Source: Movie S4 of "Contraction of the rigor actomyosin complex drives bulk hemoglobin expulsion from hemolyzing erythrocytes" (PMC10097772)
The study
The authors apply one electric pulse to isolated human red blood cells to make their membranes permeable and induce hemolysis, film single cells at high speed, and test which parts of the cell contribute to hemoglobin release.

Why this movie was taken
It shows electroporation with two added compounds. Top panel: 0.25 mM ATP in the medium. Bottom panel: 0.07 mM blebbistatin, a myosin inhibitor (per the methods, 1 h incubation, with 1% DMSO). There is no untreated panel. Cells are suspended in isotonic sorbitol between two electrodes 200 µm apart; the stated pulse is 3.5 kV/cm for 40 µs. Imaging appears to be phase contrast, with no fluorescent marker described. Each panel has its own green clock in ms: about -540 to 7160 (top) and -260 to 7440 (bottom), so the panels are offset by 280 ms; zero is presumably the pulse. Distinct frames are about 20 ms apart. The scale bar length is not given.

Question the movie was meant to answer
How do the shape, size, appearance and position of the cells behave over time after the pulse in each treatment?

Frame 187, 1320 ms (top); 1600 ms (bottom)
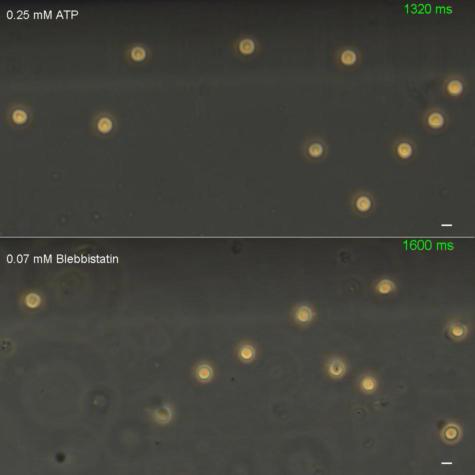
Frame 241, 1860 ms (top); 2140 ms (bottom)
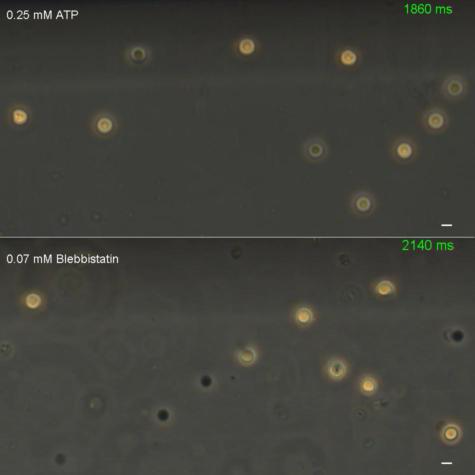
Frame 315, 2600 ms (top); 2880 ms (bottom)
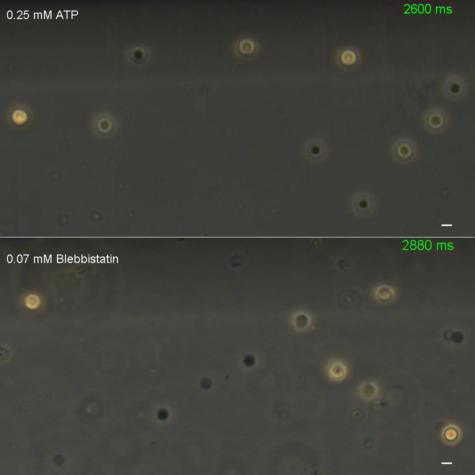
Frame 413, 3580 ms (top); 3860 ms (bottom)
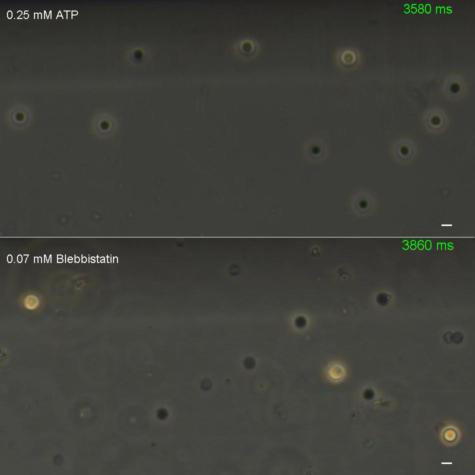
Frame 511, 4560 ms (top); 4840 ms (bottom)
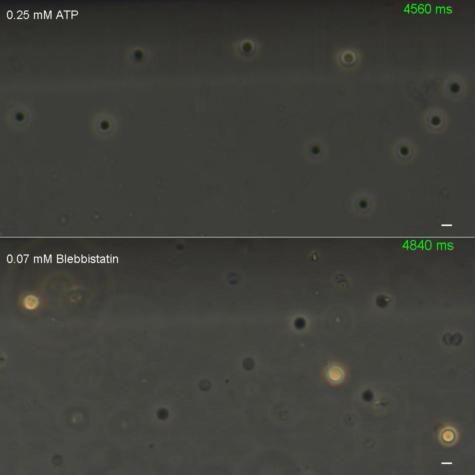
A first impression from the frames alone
A dark slit forms after the pulse in the last cell to lyse, before that cell rounds up. Frames: around 340-1060 ms this cell shows a small central dot. By about 1280-1500 ms a dark slit crosses it. The slit is strong at about 1720-2400 ms, closes by about 3800 ms, and the cell leaks from about 5000 ms. The notes describe the slit closing but not that it seems to form after the pulse. Established knowledge: if pores pass KCl faster than sorbitol enters, a cell in isotonic sorbitol should first lose water and only later swell by colloid osmosis. Inference: the slit may be a deepened or folded, stomatocyte-like dimple from an early shrinking phase. That phase would add spare membrane and could help explain the longest delay. Tilting of a discocyte is the main alternative.

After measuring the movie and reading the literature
A cell's existing dimple darkens as it swells
In one drug-treated red blood cell a dark dimple that was already there before the electric pulse becomes a longer, darker slit while the cell's outline grows, so there is no sign in this cell that it first shrank, although a single flat view cannot measure its volume.

What could not be shown comes first. Cell volume, height and 3D tilt cannot be measured from this movie, and my test for the simplest rival, a tilted disc turning to face the viewer, came out against it: the dark mark stays off-centre while the slit is strongest, and the bright crescent becomes slightly more lopsided. An earlier figure suggesting centring came from an outline broken by the slit and is withdrawn.

What is seen, in one cell of the blebbistatin panel: a resting red cell has a dimple that looks dark in phase contrast. This cell's dark mark is present before the lamp-off frame, at contrast 58±3 and length 3.9 px. From about 1.1 s it deepens to 76 and lengthens to 7.0 px, then fades by about 4.3 s; leakage begins near 5.1 s. The slit is therefore a change in an existing mark, not a new one.

The first reader proposed early water loss. This cell gives no sign of it: its outline is 1.06-1.15 of baseline from the start of the response and grows to +39% by 2.6-2.9 s. A growing outline is not a growing volume, so a hidden loss is not excluded. It is also not general: 3 of 9 measured cells lose outline area early, one beside a lysing neighbour.

My preferred account, at about 50%, is that the existing dimple changes look as the cell swells, drifts and shifts in height, with some turning. A real fold without shrinkage is the next candidate. Untreated cells in movie S2 do show dimples turning into lines as they rotate, but their outlines narrow, so they are a partial match only. The idea that the slit delays lysis rests on one cell; 2 of 9 traced cells never empty.

The paper already gives the shrink-then-swell mechanism (Fig. 1, Fig. S8) and says of this movie that treated cells skip the spiculated stage. Fig. 4 does not cover the slit period. Only the slit's appearance is left.

Clock note: all 12 marked blebbistatin cells first deviate at 1080-1140 ms, and 10 ATP cells at 1140-1500 ms, whereas movie S1 responds within 0.07 s of its labelled pulse, in a region chosen low in the frame to avoid most of the label. Zero in movie S4 may mark lamp-off rather than the pulse. That is inference; treatments and cameras differ.

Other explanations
(a) Real cup or fold during swelling without shrinkage, about 22%. For: deeper, longer mark with growing outline; the paper says blebbistatin cells skip the spiculated stage. Against: one view, one cell.
(b) Early water loss folding the dimple (the reader's reading), about 15%. For: the paper's model has a 100 to 75 fL drop; 3 of 9 other cells lose outline area early. Against: this cell's outline never dips; slit peak is about 0.6-1.0 s after cells first respond, while the modelled minimum is 0.25 s. Projected area is not volume, so not excluded.
(c) Change in this cell's height (focus) alone, about 13%. For: outline and halo grow together, and 'bottom right' changes outline strongly. Against: top-left cell stays 1.00-1.01, so no global focus jump.
(d) Spare membrane explaining the longest delay: untestable with n=1; 2 of 9 traced cells never empty.

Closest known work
PMC10097772 (source; opened) is nearest: same cells and pulse, shrink-then-swell mechanism, discocyte to spherocyte, no echinocytes with blebbistatin. Left as new: only the slit-like look of one cell's dimple on the way. PMC8778525 (opened, passages): alpha-hemolysin gives red cells a slight volume drop then swelling with shape change; toxin, population, minutes. PMC11854928 (opened, passages): saponin drives echino-, stomato- and spherocytic forms by dose; no pulse. PMC3705273 (search abstract only): shrinkage before lysis by the same toxin.

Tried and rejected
Face-on turning of a tilted disc: tested and not supported. Threshold-40 outline: broken by the slit; its area, aspect ratio, offset and asymmetry at the slit's peak are discarded. Aspect ratio is threshold dependent: 0.90 to 0.98 at 15; 0.91 to 0.88 then 0.95 at 20; unchanged at 30, so rounding is not claimed. Lamp recovery as cause: rejected, cell steady 360-1060 ms and flat background. Global focus jump: rejected by top-left cell. Cathode-side membrane tip at 1060-1120 ms: none resolvable. Script failure: a check. Literature searches 24-27 and 31-33 found no published slit; openly licensed titles and abstracts only.

